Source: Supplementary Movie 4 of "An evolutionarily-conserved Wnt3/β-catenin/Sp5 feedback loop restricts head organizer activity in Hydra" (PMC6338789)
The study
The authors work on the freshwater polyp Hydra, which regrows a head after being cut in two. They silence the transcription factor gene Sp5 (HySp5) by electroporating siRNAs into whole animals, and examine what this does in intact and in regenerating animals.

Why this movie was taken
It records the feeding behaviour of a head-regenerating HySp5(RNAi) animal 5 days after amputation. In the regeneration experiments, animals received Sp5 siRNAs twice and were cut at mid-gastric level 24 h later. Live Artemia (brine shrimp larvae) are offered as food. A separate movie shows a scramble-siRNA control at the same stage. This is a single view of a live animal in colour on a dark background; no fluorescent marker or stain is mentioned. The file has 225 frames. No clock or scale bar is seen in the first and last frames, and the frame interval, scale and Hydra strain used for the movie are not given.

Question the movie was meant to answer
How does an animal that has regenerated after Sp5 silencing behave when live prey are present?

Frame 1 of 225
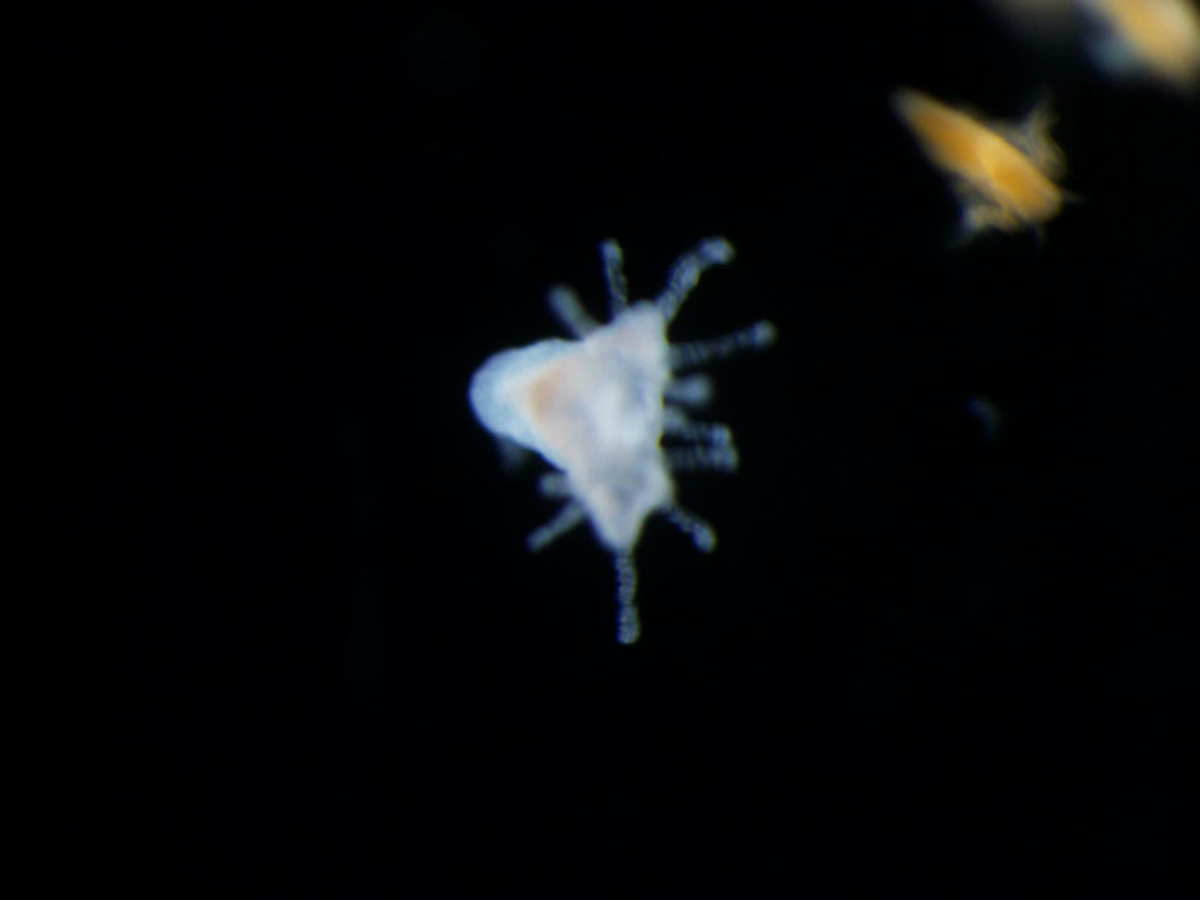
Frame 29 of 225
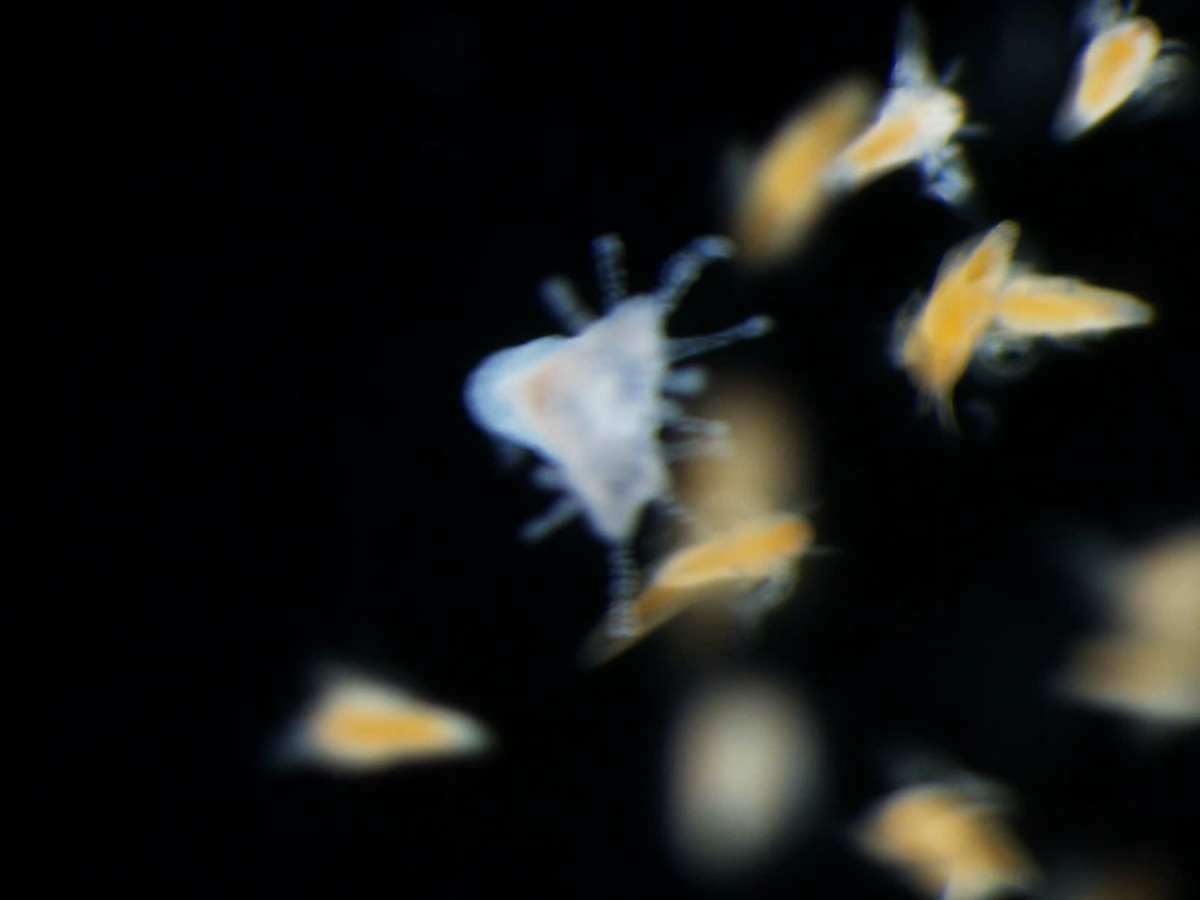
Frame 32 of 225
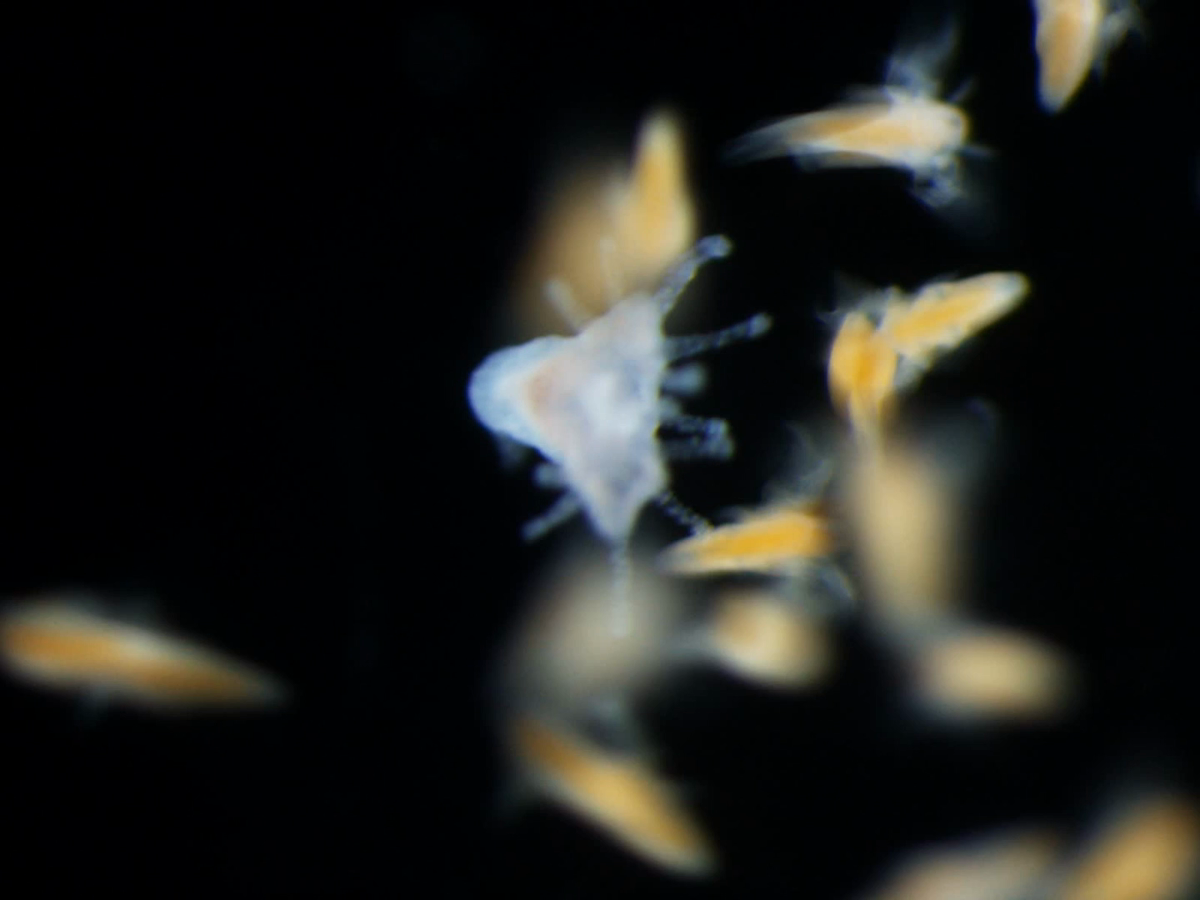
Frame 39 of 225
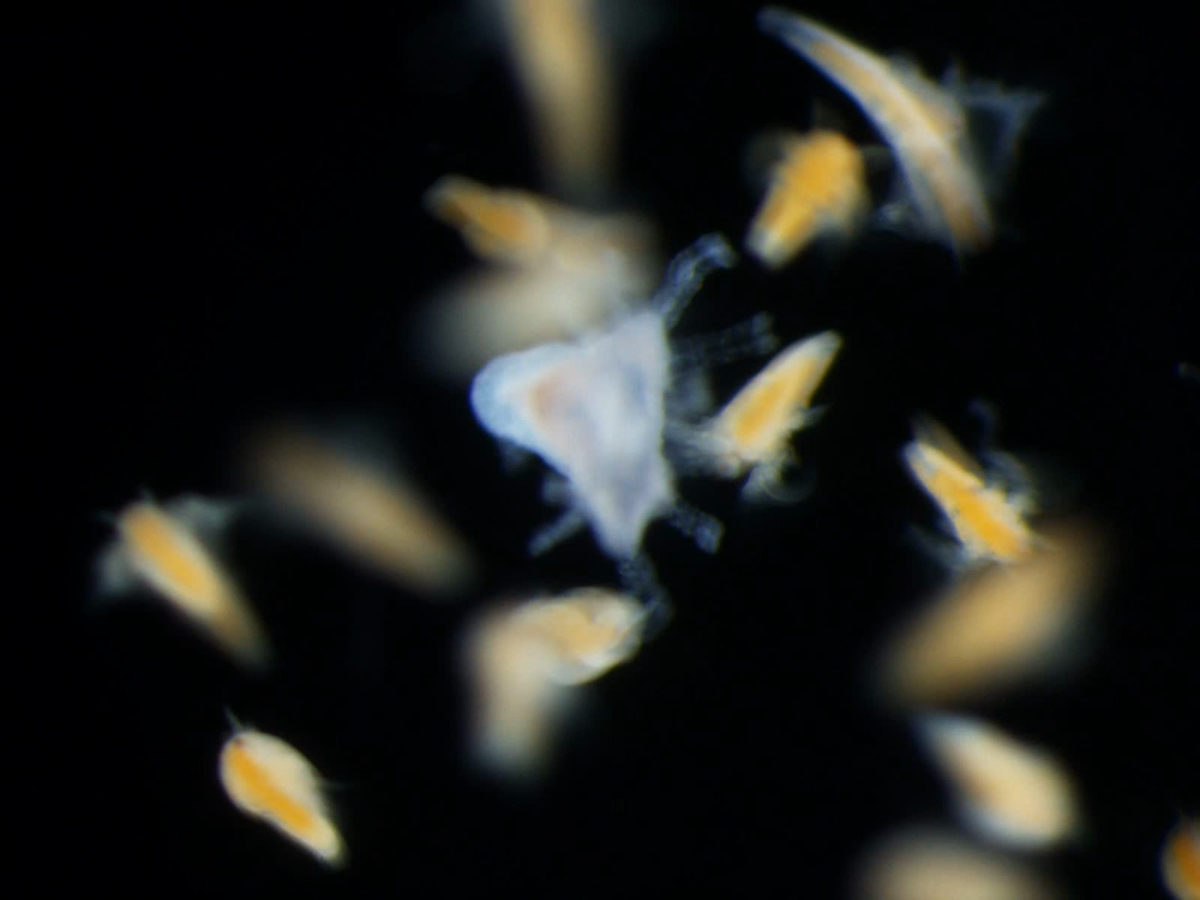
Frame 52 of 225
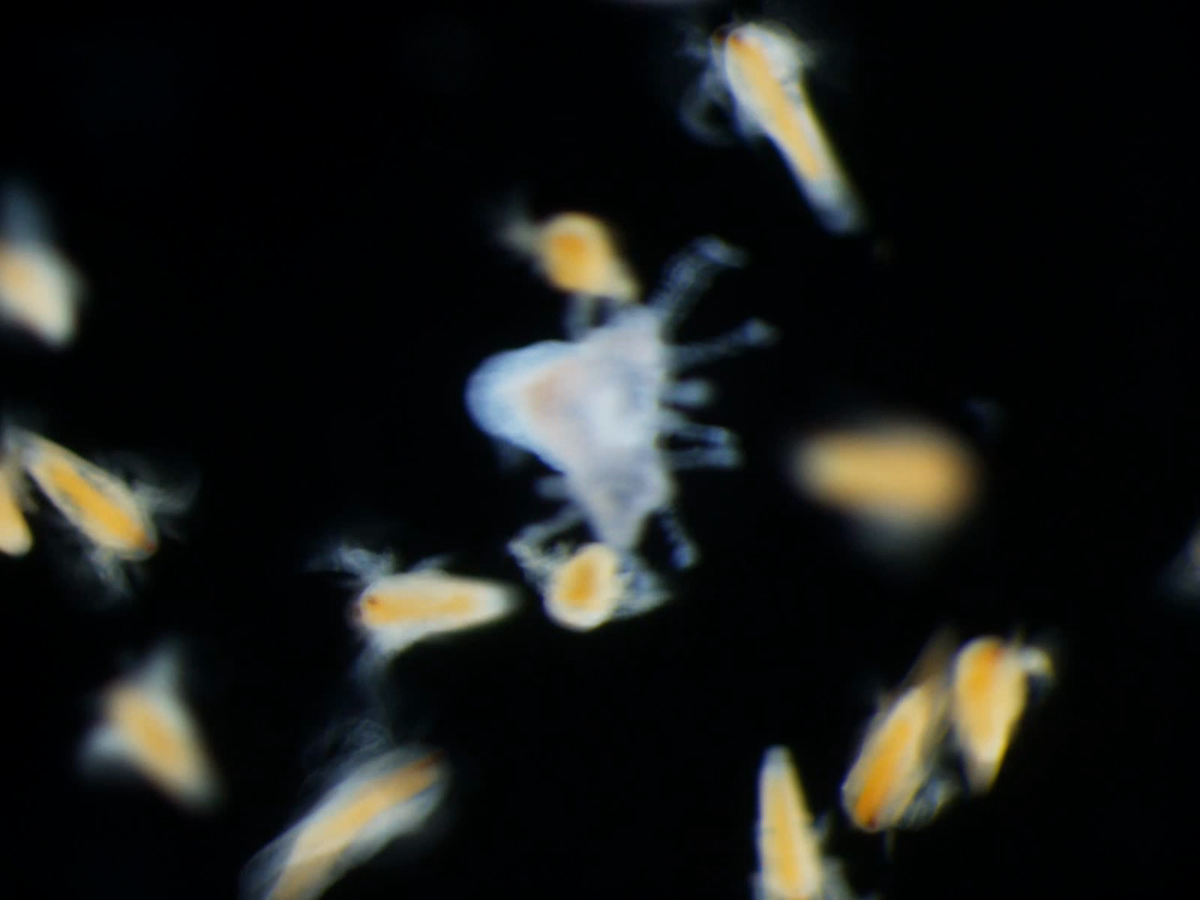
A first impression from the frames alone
A single regenerate captures prey at several separate sites around its body. Frames: about a dozen short tentacles surround two projecting corners, and held nauplii build up at both corners, between them and along the flank until about eight are aboard. Established: a normal Hydra head has one mouth ringed by tentacles, and Sp5 restrains Wnt3-driven head formation. Inference: the extra head-like regions have working battery cells and sensory triggering, so ectopic patterning here produced functional capture tissue. The frames do not show whether each site has its own mouth or whether there is one enlarged tentacle field.

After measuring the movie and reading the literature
Many-headed Hydra regenerate catches shrimp at several sites
One Hydra that regrew after the Sp5 gene was silenced held eight brine shrimp spread over its tentacle-bearing end, which the source paper already reports as capture by extra heads; whether each site has its own mouth was not tested here.

What could not be tested comes first. This animal was not stained for heads or mouths, it is seen from one side, and none of my swallowing measurements was positive. The movie can show capture, but it cannot count heads or show why they formed.

A normal Hydra has one mouth ringed by long tentacles (established knowledge). This regenerate has a squat triangular body, a bare rounded end and two projecting corners, with 10-11 short tentacles separable by measurement. Brine shrimp larvae stick at the upper left, lower corner, lower-left flank, right side, over the body, top, lower corner again and top again. Eight are held at frame 225, seven of them for about 60 frames or more and the last for 9. A persistence test rises from 0 before frame 47 to 7 blobs by frames 204-223, not at every step. Tracked prey drift about as far as the animal's foot end. The observation is confirmed for one animal, narrowed to the tentacle-bearing part.

The controls limit the inference. Both scramble animals also hold several prey at several points. Most are on one head's tentacles, but in Movie 3 one larva stays beside the foot end, which corrects my earlier wording. Multiple capture points alone therefore do not show extra heads. The other silenced animal (1 of 1) also holds prey on several tentacle groups. I make no claim about rates or about silenced animals in general.

The best reading is still the authors': Sp5 loss lets the cut end make several head regions, and their tentacles work. The support comes mainly from other animals: multiheaded regenerates 47/47, several Wnt3 spots 40/40 and the same outline in Supp. Fig. 7. That this individual has separate heads is inferred; a single enlarged oral field remains possible.

Several prey lie tail-first against tissue and one becomes a rounded lump. But one tail-first larva's eye does not move steadily towards the body over 60 frames, and two others do not clearly shorten. Swallowing is unproven here.

The finding is already in print. The legend of this movie states it, the text says ectopic heads catch and ingest prey, and the review file uses the movies as an answer about feeding. A later paper repeats the phenotype and limits it by strain. What is left is a count in one animal and a caution: Movie 4 supports 'catch' better than 'ingest' or 'each head'.

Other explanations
1. One enlarged oral field with one mouth and many tentacles, looking cornered because the animal is contracted (about 10%). For: tentacles continue between the corners and 0 mouths are seen. Against: several Wnt3 spots in 40/40 sibling regenerates. Needs staining of this animal; cannot be run.

2. Ordinary multi-tentacle capture explains the spread, with no need for extra heads (about 5%). For: 2 of 2 controls hold several prey at several points, with one Movie 3 prey near the foot. Against: here there are 10 or more short tentacles on two corners and both sides, and prey sit close to the body at each, whereas controls have one crown on a column. The count and multiplicity of prey are not evidence for silencing.

3. Prey merely passing or lying in front. Against: 7 of 8 stay for about 60 frames or more. The over-body prey persists too, but its attachment is unseen; the eighth is seen for only 9 frames.

4. Swallowing at two mouths. For: the first lower-corner prey becomes a rounded lump by frame 71; a later one and the upper-left prey are tail-first. Against: the red eye spot of the tail-first lower prey stays within x 680-691, y 532-563 in 10 of 11 samples from frame 165 to 225 (the other is a misdetection), with no steady approach. Upper-left orange length is 96-104 px in frames 71-160 and flank length 124-139 px. Not supported within the movie.

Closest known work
PMC6338789 (source, passages opened): same animal type, same movie and same conclusion. Left over: only a count and positions of captured prey in one animal, and the point that swallowing is not visible in Movie 4.

PMC11201823 (passages opened): restates that Sp5 knockdown gives ectopic heads and regeneration of animals with multiple heads, in Hv_Basel but not Hv_AEP2. I saw no feeding test in the passages read.

PMC6079037 (abstract only, not opened): thrombospondin and organizer restriction; no feeding in the part seen.

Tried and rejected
My first draft said all control prey sit on one crown. Closer views contradict this for Movie 3: one prey stays beside the foot end in frames 400-452. Claim withdrawn.

Perimeter-cover fraction: 0.89 here, against a transient 0.70 and final 0.46 in the intact control, 0.42 in the regenerating control and 0.61 in the intact silenced animal. Rejected because the body mask is fixed and animals move.

Automatic counts in controls: prey merge, so they are not comparable.

Swallowing tests: no progressive shortening or eye approach; some traces jump to neighbours. Flank eye detection jumped in frames 162-174 and 198.

Capture rates were not compared: prey density, magnification and length (225 versus 450-452 frames) differ.

